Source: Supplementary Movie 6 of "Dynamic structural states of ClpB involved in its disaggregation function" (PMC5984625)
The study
The authors use high-speed atomic force microscopy (HS-AFM) to film single molecules of ClpB, an ATP-driven AAA+ protein, and test how nucleotides and mutations affect its shape and behaviour. The protein is purified Thermus thermophilus ClpB; there are no cells.

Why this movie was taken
In most of the paper's HS-AFM experiments the protein was preincubated with 2 mM ATP at 55 °C before imaging. Here it was not preincubated with ATP; 3 mM ATP was added during imaging. The protein is ΔN-TClpB, lacking the N-terminal domain and treated as wild type in the paper. It lies on bare mica in buffer. There are no fluorescent markers: the colour scale shows height, brighter being higher; the exact height range for this movie is not given. Single panel. The printed clock runs from -4 s to 495.5 s; time 0 is presumably the ATP addition, though this is not stated. Scale bar 20 nm.

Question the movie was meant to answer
Does the appearance of the protein on the surface change after ATP is added, and if so when and how?

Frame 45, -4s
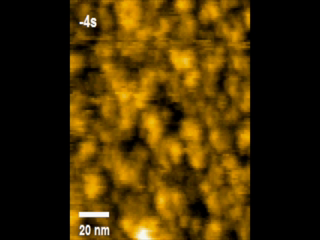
ClpB is an ATP-driven disaggregase that, in bacteria, works with the DnaK chaperone system to pull polypeptides out of aggregates and thread them through the pore of a six-subunit ring. Each subunit carries two AAA+ ATPase domains and a coiled-coil middle domain. The N-terminal domain, which helps engage substrate, is missing here, but the ring-forming ATPase core remains. In other work, ATP binding at the interfaces between neighbouring subunits stabilises the hexamer, and without nucleotide ClpB tends to fall into smaller oligomers. This protein was never preincubated with ATP, so the experiment asks whether ATP added during imaging can organise molecules already lying on mica.

Just before the presumed addition, the protein forms a crowded, disordered layer. Its subunits or small assemblies appear as irregular lumps, many roughly 8–15 nm across, some merging into short ridges around low gaps that are probably bare mica or thinly covered. I see no convincing ring with a central pore, which fits a population lacking stable hexamers. That is still an inference: molecules moving during the scan, or a blunt tip, could blur real rings, and the lumps cannot be counted as subunits. The single tallest particle is probably stacked or aggregated protein.

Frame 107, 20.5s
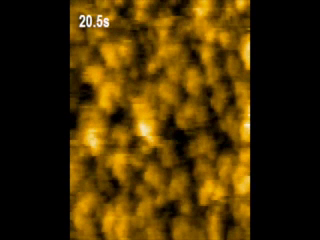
ClpB has not visibly organised into rings by 20 s after the presumed ATP addition. Its subunits or small assemblies still form a crowded layer of irregular lumps, with no convincing central pores. The molecules were already loosely held before time 0: between -4 and -0.5 s, a branched cluster rearranged into two separate ridges, so shuffling alone cannot be taken as an ATP response.

The surface is lost at 0.5 s, probably because adding the solution disturbed the tip. When it returns at 1.5–4.5 s nothing can be matched to the layer before time 0, so the new tall particles and broader lumps may simply be a different patch. The surface is lost again from about 5 to 18 s, but this time the same patch comes back: the tall particle near the centre, the gap beside it and a tall particle at the right edge reappear with only a small sideways shift. Much of this layer therefore keeps its places for the first 20 s, with no wholesale reorganisation.

Nucleotide binding is normally fast once ATP arrives. If mixing is complete, the slow step is probably subunits meeting and fitting together on mica, perhaps slower still for a thermophilic protein without the 55 °C preincubation.

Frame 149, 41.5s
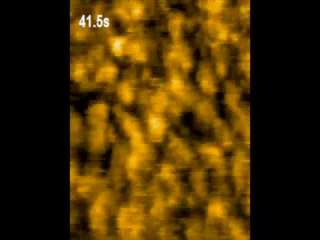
ClpB is still rearranging locally rather than assembling into clear rings. A large gap in the layer, and several lumps around it, can be followed until 37.5 s, so most of the protein stays put while neighbours merge, separate and change outline. Of the two tallest particles, one loses its peak by 23.5 s; the other lasts until at least 34.5 s, then drops by 37.5 s. Loosely stacked protein could have detached, slid off or settled, possibly nudged by the tip.

By 41.5 s, narrower, elongated assemblies have replaced the broad lumps, including a straight segment and a slanted ridge beside the large gap. Subunits may be pairing into partial arcs, but the whole field sharpens within about 4 s, which suggests that tip shape or contact also changed. One irregular loop around a low centre appears toward the lower part of the layer. It could be a partial oligomer or neighbours enclosing a gap; only persistence would support ATP-driven assembly.

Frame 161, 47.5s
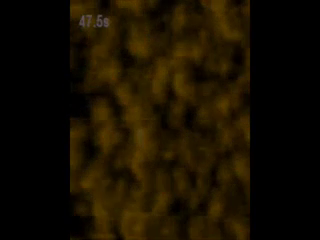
ClpB keeps exchanging contacts within its crowded layer, still without stable rings, about 47 s after the presumed ATP addition. The irregular loop seen at 41.5 s is no longer recognisable by 42.5 s, so it was probably a passing arrangement of neighbours rather than an assembled hexamer. The tall particle beside the slanted ridge disappears from its place by 43.5 s, as the ridge's upper part becomes taller. Protein may have moved onto the ridge, although detachment and a separate rearrangement would look similar. The ridge itself persists until at least 46.5 s, while the large gap nearby narrows and partly reopens. Some contacts therefore last several seconds while others change within about one.

This mobility could let subunits try different partners, but it resembles the pre-addition shuffling and gives no clear ATP signature. The overall darkening is not loss of height or protein: the printed clock fades too, so this is a video fade.

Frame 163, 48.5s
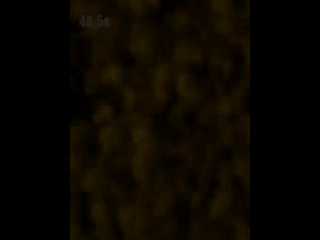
ClpB keeps most of its contacts over this second, and still shows no ring that would mark ATP-driven assembly. The ridge with the tallest particle at its upper end persists, as do the large gap at the layer's edge and most neighbouring lumps, so the layer is loosely held rather than freely diffusing.

The clearest local change is beside the gap. The low area above one lump widens, that lump separates more sharply from the protein below it, and a link in the chain leading to the ridge becomes less distinct. Subunits or small assemblies may have shifted or let go of a partner, but a tip slip during the scan could do the same.

Elsewhere, several lumps form an open arc around a low patch. The patch was already there, so this is probably neighbours bordering a gap, not an oligomer closing. The video fade is now nearly complete, so heights cannot be compared between these frames.

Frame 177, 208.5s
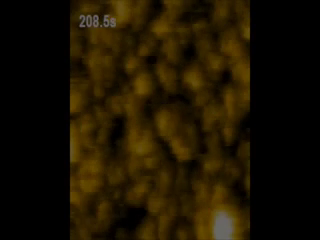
ClpB remains a crowded, mostly disordered layer more than three minutes after the presumed ATP addition, so ATP has not produced an obvious field of stable hexamers by now. The movie skips from 48.5 s to about 207 s. The ridge and large edge gap can no longer be recognised, but molecular exchange, drift or a new scan area could each explain that, and the timing of any change is hidden.

The best candidate for a closed oligomer is a compact oval near the layer's left edge, already present at 207.5 s, with raised protein around a slightly lower middle. Several subunits have probably joined there, as ATP-stabilised contacts would favour, but its dip is still faint. A larger oval near the centre, with a raised flank curving around a slightly lower interior, is a weaker candidate: it spans about two to three neighbouring lumps, its far side is indistinct, and adjacent small assemblies could look the same.

One particle at the layer's lower edge stands far above its neighbours, probably stacked or aggregated protein rather than a single flat ring. The video is fading in, so heights can be compared only within this frame.

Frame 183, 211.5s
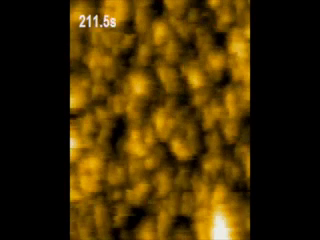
ClpB shows its most ring-like assembly so far in the oval near the layer's left edge, with raised protein all round a small central dip. It is the same oval as at 208.5 s; its dip is clearest at 209.5 s, a slit by 210.5 s and a shallow notch by 211.5 s, while the outline holds. The video appears squeezed sideways by about a quarter, so the true outline is probably near round, some 15–18 nm across, a reasonable size for one hexamer. This fits several subunits joined in a ring, the contacts ATP binding would favour, with the pore only intermittently resolved or the ring deforming. Two close neighbours enclosing a dip remain possible, and one oval cannot show that ATP caused it.

The central oval now looks less like a single ring. Its raised flank splits into an upper lump and a lower, curved one by 209.5 s, and they stay distinct, so it was probably adjoining assemblies.

Most other lumps and the very tall particle keep their places while their outlines shift. The overall brightening is mainly the video fade-in, not protein gaining height.

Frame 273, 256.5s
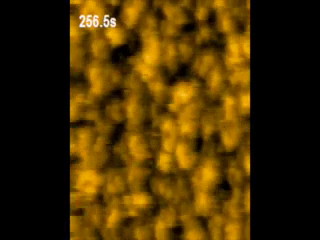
ClpB's ring candidate near the layer's left edge now has the persistence that earlier loops lacked, which strengthens the case for a closed oligomer. An assembly stays at nearly the same place through 256.5 s, though its shape varies: a compact ring with a central dip at 226.5 and 241.5 s, longer and less clearly pored at 234.5 and 248.5 s, then compact with a shallow dip again. A flexible ring whose subunits shift during ATP turnover could do this, as ClpB hexamers change shape in other work, but a neighbour attaching and leaving would look similar. At 243.5 s tall protein does sit over its upper side, and a second later it is gone and the dip is back. One ring still cannot show that ATP caused it.

Around it, some contacts turn over while others hold. The very tall particle at the lower edge disappears between 221.5 and 222.5 s, too fast to see it move, probably by detaching or being swept away. Near the centre, lumps align into two parallel ridges by 247.5 s that still lie side by side at 256.5 s, with another lump added at their lower end, so these neighbours hold for about ten seconds. The long gap above the ring candidate narrows but stays, arguing against wholesale drift. Most of the layer remains disordered.

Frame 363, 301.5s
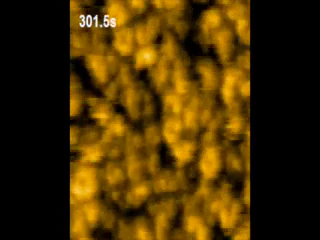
ClpB now looks more like a population forming closed oligomers, because ring-like ovals are no longer confined to one site. The candidate near the layer's left edge persists throughout, with its central dip recurring (clear at 278.5 and 286.5 s). By 301.5 s it is larger and its lower rim higher, through added subunits, a neighbour riding up or a shape change.

A second oval replaces a smaller lump in the upper layer by 286.5 s and remains at 301.5 s, with a faint dip. By then another oval with a shallow centre stands right of the central cluster, too recent to judge. Subunits may be finding partners, with ATP stabilising their interfaces, but there is no ATP-free control over this time.

The gap beside the second oval's site fills by 278.5 s, while others open along the left and upper right. Protein may be gathering into compact assemblies and baring mica, although desorption or changed tip contact could contribute. A tall particle below the central cluster, seen at 271.5 and 278.5 s, is lower by 294.5 s, so loose contacts still turn over.

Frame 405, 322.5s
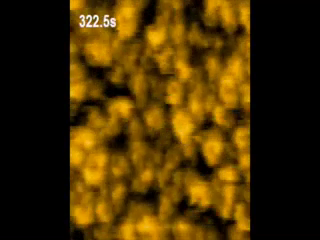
ClpB now shows closed oligomers at several sites, and one of them opens and falls apart in view. Toward the lower right, a lump becomes a ring with a clear pore at 313.5 s. It opens at its lower side into an arch by 316.5 s, separates into strands at about 318 s, and by 319.5 s only a narrow ridge remains. A ring parting at one subunit interface would look like this; in other work on this protein, HS-AFM shows rings that open along a seam [PMC8376356]. The tip could have helped.

Other candidates last longer. The ring near the layer's left edge persists throughout, with its dip still present at 322.5 s. The oval right of the central cluster survives, more compact and tapered, with a faint dip. Another oval near the right edge is present from 313.5 s and encloses a dip by 318.5 s. ATP-stabilised subunit interfaces could explain this growing set, though crowded neighbours can still mimic rings.

Looser contacts also fail. The lump between the central cluster and the tapered oval becomes taller at 308.5 s and is gone by 310.5 s, leaving a wide gap. It probably rode up and detached or moved away. Smaller protein partly refills the gap, but it stays open.

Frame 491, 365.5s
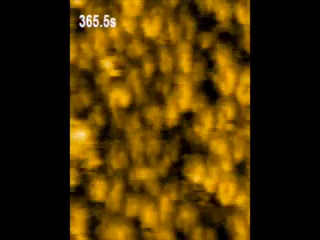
ClpB now loses three of its longest-lasting ring candidates, showing that closed forms here are not permanent. The tapered oval right of the central cluster survives to 344.5 s, then smears and is gone by 350.5 s, replaced by lower, narrower protein. The ring near the layer's left edge looks stretched at times, as at 350.5 s, but its dip returns repeatedly and is clear at 351.5, 355.5 and 359.5 s. It is lost only at about 362–363 s, and a tall, probably stacked mass stands beside its site at 365.5 s. A ring-like form therefore held that site for about 150 s, though its subunits could have exchanged meanwhile. The right-edge ring, clearly pored at 346.5 s and from 354.5 to 360.5 s, distorts into a curved strand by about 362 s. Rings may split and swap subunits during ATP turnover: in the paper's recording of preincubated protein, a ring on mica splits within a second and one half joins a neighbouring fragment. Here the tip or crowding could also part them.

Others form meanwhile. The arch left of centre draws into a compact form around a dip by 350.5 s and keeps it as a notch at 365.5 s. Toward the lower right, an oval first pored at about 332 s becomes irregular, then compact again, with a central slit at 365.5 s. The layer is not uniformly hexameric.

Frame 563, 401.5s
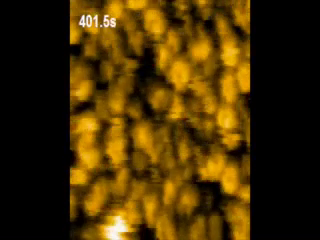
ClpB keeps compact, closed-looking oligomers at several sites, chiefly in the right half of the layer, while others still fall apart. The long ridge right of centre shows formation best: it is still a ridge at 371.5 s, its lower part curves around a low centre at 373.5 s, it separates as an oval by 379.5 s, and that oval lasts to 401.5 s with a central dip clear from about 384.5 s. Protein already in contact may have closed into a ring, as ATP-stabilised interfaces would favour. Near the right edge, neighbouring ovals show dips, the oval toward the lower right that had a slit at 365.5 s persists throughout, and a ring with a distinct pore lies at the upper edge from 387.5 to 397.5 s.

Turnover continues on the left. The notched form left of centre loses its notch after about 375 s, survives as a compact lump and breaks up at 388–389 s. A ring lower down is clear from 385.5 to 389.5 s, then merges into an irregular mass by 395.5 s. A particle at the lower edge becomes very tall, probably stacked protein. Formation and loss therefore run side by side, and clearly pored rings do not become more numerous overall; crowding and tip resolution also affect what can be seen.

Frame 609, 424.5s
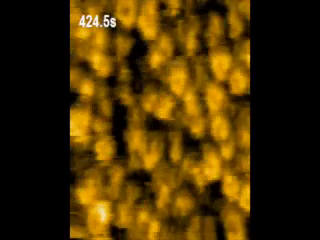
ClpB now keeps ring-like assemblies at several sites, while protein beside the central gap stays highly mobile. An oval at the upper edge, brought into view partly by slow drift, shows a clear central dip from about 411.5 s through 424.5 s, one of the most convincing pores so far. The ovals right of centre and along the right side mostly persist, and the lower-right oval that had a slit at 365.5 s still shows a faint dip. This fits closed oligomers held by ATP-stabilised interfaces, though subunits cannot be counted.

The left-hand neighbour of that lower-right oval is less settled. It is a deep U, nearly a broad open ring, from about 403 to 409 s, and a filled, irregular lump from about 416 s, perhaps because an open oligomer collapsed, lost a partner or was covered.

Protein beside the gap moves furthest. Present to the gap's left at 412.5 s, it smears into the gap at 415.5 s and stands alone in it at 416.5 s, with its old place now bare, then returns left by 418.5 s. The vacated place suggests one assembly hopping across mica and back, though different ones could exchange. The tall particle persists within a wider oval, so it is probably stacked on other protein.

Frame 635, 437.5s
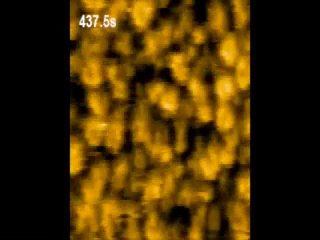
ClpB now separates into two behaviours: a fairly stable set of compact assemblies on the right, and protein on the left that repeatedly changes partners. The ovals along the right side, the central pair and the narrow assembly below it keep their arrangement while drifting together, so whole-field drift is not reorganisation. Drift also probably carries the upper-edge oval out of view; its pore is still clear at 428.5 s, so its absence is not evidence of breakdown.

On the left, protein curves around a broad low area at 426.5 s, but the arc breaks into separate lumps by 428.5 s. It was too wide and brief for a stable hexamer. Protein there then regroups into two neighbouring ovals by 435.5 s, still present at 437.5 s, and an oval above them shows a central dip. This fits subunits trying several arrangements before closing, although crowding could produce the same shapes.

Even long-lived assemblies can go. The lower-right oval with the recurring dip, traceable since about 332 s, is intact at 434.5 s and gone at 435.5 s, leaving a gap. It probably detached or slid away nearly whole, perhaps pushed by the tip, rather than falling apart slowly. The tall particle on the left loses its peak by 432.5 s.

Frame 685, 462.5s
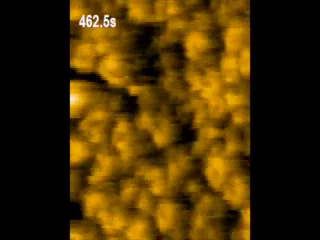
ClpB shows many compact, rounded assemblies by 446.5 s, several with a central dip, which fits more closed oligomers, but pores then become hard to confirm. Lumps stretched along the drift direction at 441.5–443.5 s look round again by 445.5 s. Because this happens across the whole field within seconds, less drift distortion explains it better than rings closing together. From about 450 s small gaps fill and outlines broaden in both directions while streaks appear, as a blunter tip contact or mobile protein would produce, so the continuous look is weak evidence that rings are packing side by side.

The oval to the upper right of the central gap persists from 446.5 s, and another toward the lower right shows a shallow dip at 462.5 s; these are the firmest candidates for oligomers held by ATP-stabilised interfaces. The gap itself lengthens by 454.5 s, then becomes streaked as if mobile protein is crossing it. On the left, a cleft narrows by 458.5 s and reopens by 462.5 s above a very tall, probably stacked particle. The layer has therefore not been immobilised.

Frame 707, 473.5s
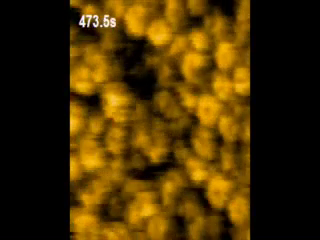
ClpB now presents clear closed oligomers again, most of them in the right half of the layer. The lower-right oval flagged at 462.5 s persists throughout while drifting with its neighbours, and its dip is distinct at 470.5 and 473.5 s. By 473.5 s, an oval right of centre has a well-enclosed pore, and another just below it shows a fainter dip. Recurrence at similar sizes favours rings held by ATP-stabilised interfaces over chance neighbours, although sharper imaging also helps and subunits remain uncountable.

Left of the central gap, one assembly reveals a less settled form. It is a crescent at 464.5 s, curves almost all the way round a low centre at 466.5 s, is a clear arc open toward the gap at 470.5–471.5 s, then a taller, filled lump by 473.5 s. It may be an incomplete ring, or a complete one opening at one interface: in the paper's recording of a preincubated ring at millimolar ATP, the ring opens into a U and is closed again about a second later. The filled form could be a tilted ring, added protein or a neighbour riding over it; closure is not shown. Low protein intermittently bridges the gap.

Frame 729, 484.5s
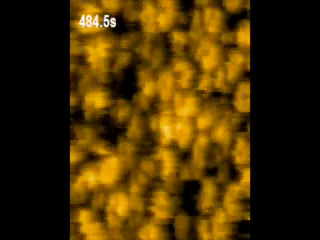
ClpB now gives its best evidence of a closed oligomer. The assembly left of the central gap, an open arc at 470.5 s and a filled lump at 473.5 s, is a round ring with an enclosed pore by 475.5 s. It holds until 483.5 s, although the pore is fainter around 478.5 s. Three readings fit: the arc gained its missing subunits, a complete ring that had opened closed again, or overlying protein left a ring that was already complete. Since the assembly had already curved almost fully round a low centre at 466.5 s, reversible opening is at least as likely as new assembly. ATP-stabilised interfaces would explain how it then survives contact with its neighbours. The pored oval right of centre and the lower-right oval persist over the same seconds, while protein between them stays low and smeared, probably because it is mobile.

By 484.5 s none of these landmarks can be matched. So sudden a change across the whole field probably means a shifted scan area rather than collective disassembly, so the ring's disappearance is not evidence of breakdown. Ring-like ovals are present here too, with dips at the right edge and above a tall central pair, amid many irregular assemblies.

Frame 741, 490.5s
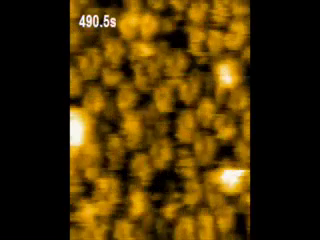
ClpB shows compact, ring-like assemblies across what is probably a fresh patch by 490.5 s, the widest distribution so far. Many separated ovals of similar size fill the layer, with shallow central dips in several near the centre, the left edge and the lower right. Finding them here suggests that closed oligomers are not confined to the areas scanned earlier, as ATP-stabilised interfaces would favour. This is not assembly within a second: at 489.5 s only the uppermost strip changes, along a sharp scan line, so the scan area probably moved partway through the frame. Sharper tip contact may also help. The three very tall particles are probably stacked or aggregated protein.

Before that jump, ClpB kept changing contacts locally. The tall central pair blurs together by 486.5 s, and an oval just above it shows an enclosed dip at 488.5 and 489.5 s. Protein also edges into the large left-hand gap at 488.5 s, but the gap is open again a second later.

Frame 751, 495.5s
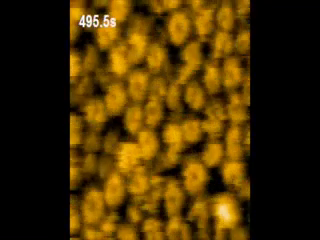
ClpB ends the movie as a layer of separate, similar-sized ovals, many with central pores, its clearest ring population and a marked contrast with the pore-less lumps before time 0. Between 491.5 and 492.5 s most landmarks change together, so the scan area probably shifted again, and this is not rapid assembly. Within the new patch, the ring between two gaps toward the lower right has a faint dip at 492.5 s and a distinct pore at 494.5 and 495.5 s. A ring near the upper edge and pairs of ovals left of centre also persist as they drift together. This fits closed, probably hexameric rings held by ATP-stabilised interfaces.

Some protein remains unsettled: one oval in the upper right gains a narrow tail by 495.5 s, perhaps a passing neighbour, and low, faint protein lies on the left.

The change therefore appears gradual and reversible locally, over minutes rather than seconds. The unseen interval, shifting patches, variable tip sharpness and missing ATP-free control prevent precise timing or proof that ATP alone caused it.

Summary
ClpB works as a six-subunit ring that uses ATP to pull polypeptides through its pore; in other bacterial ClpBs, nucleotide promotes assembly of the hexamer [PMC5507356]. At -4 s the protein forms a crowded layer of irregular lumps, with no convincing pores. Neighbours already rearrange before time 0, so movement alone is not an ATP response. Until 48.5 s contacts shift without stable rings, and the movie then skips to about 207 s, when the layer is still mostly disordered but one ring candidate is present. That candidate keeps its site until about 361 s. Others form, open or vanish: one pored ring opens and falls apart between 313.5 and 319.5 s, and another dipped oval leaves between 434.5 and 435.5 s. Clear pores stay at only a few sites until about 463 s. After probable scan-area shifts near 484, 489 and 492 s, the final patch at 495.5 s holds many separate, similar-sized rings with central pores. Allowing for the video's apparent sideways squeeze they are nearly round, about 14–15 nm across, and probably hexamers, although subunits cannot be counted.

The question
The movie answers partly. Yes, the protein's appearance changes: compare the lumps at -4 s with the pored rings at 495.5 s. The change takes minutes, with a first ring candidate at 207.5–209.5 s, several sites by 313–322 s, no steady rise after that, and the clearest population at 490.5–495.5 s. It goes through patchy gain and loss of rings, not one coordinated step. Onset cannot be dated, because about 49–207 s is missing and time 0 is only presumed to be ATP addition. The patch also changes at 0.5 s and in the last 12 s, so the start and end are not the same molecules. Blunt imaging alone does not explain the pore-less start, because the lumps before time 0 are resolved about as finely as the final rings. ATP-driven assembly is the likely reading, but without an ATP-free control it is not proven.

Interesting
1. Rings open. A pored ring at 313.5 s becomes an arch by 316.5 s and is gone by 319.5 s; elsewhere a nearly closed curve at 466.5 s is an open arc at 470.5 s and a pored ring by 475.5 s. In the paper's recording of a preincubated ring, the ring opens and recloses within seconds, and HS-AFM work describes open and closed forms [PMC8376356]. Reversible opening is therefore as likely as addition of missing subunits. Confidence is moderate for opening, low for cause. Sparse molecules, faster imaging and subunit counting would separate them.

2. Ring candidates are lost while others form; three of the longest-lasting go between about 345 and 363 s. Rings may exchange subunits during ATP turnover, as in the paper's recording where a split ring's half joins a neighbour, or the tip may break loose neighbours apart. Confidence is moderate for turnover, low for cause. Compare hydrolysis-deficient ClpB or ATPγS at several tip forces, and measure subunit exchange in solution by FRET.

3. Rings become common only after minutes, whereas nucleotide binding is normally fast. Subunit encounter on mica may be limiting, especially for a thermophilic protein without warm preincubation; alternatively, hexamers form in solution and land. Confidence is low. Vary temperature and surface density, wash away free protein before adding ATP, and image one fixed area with an ATP-free control.

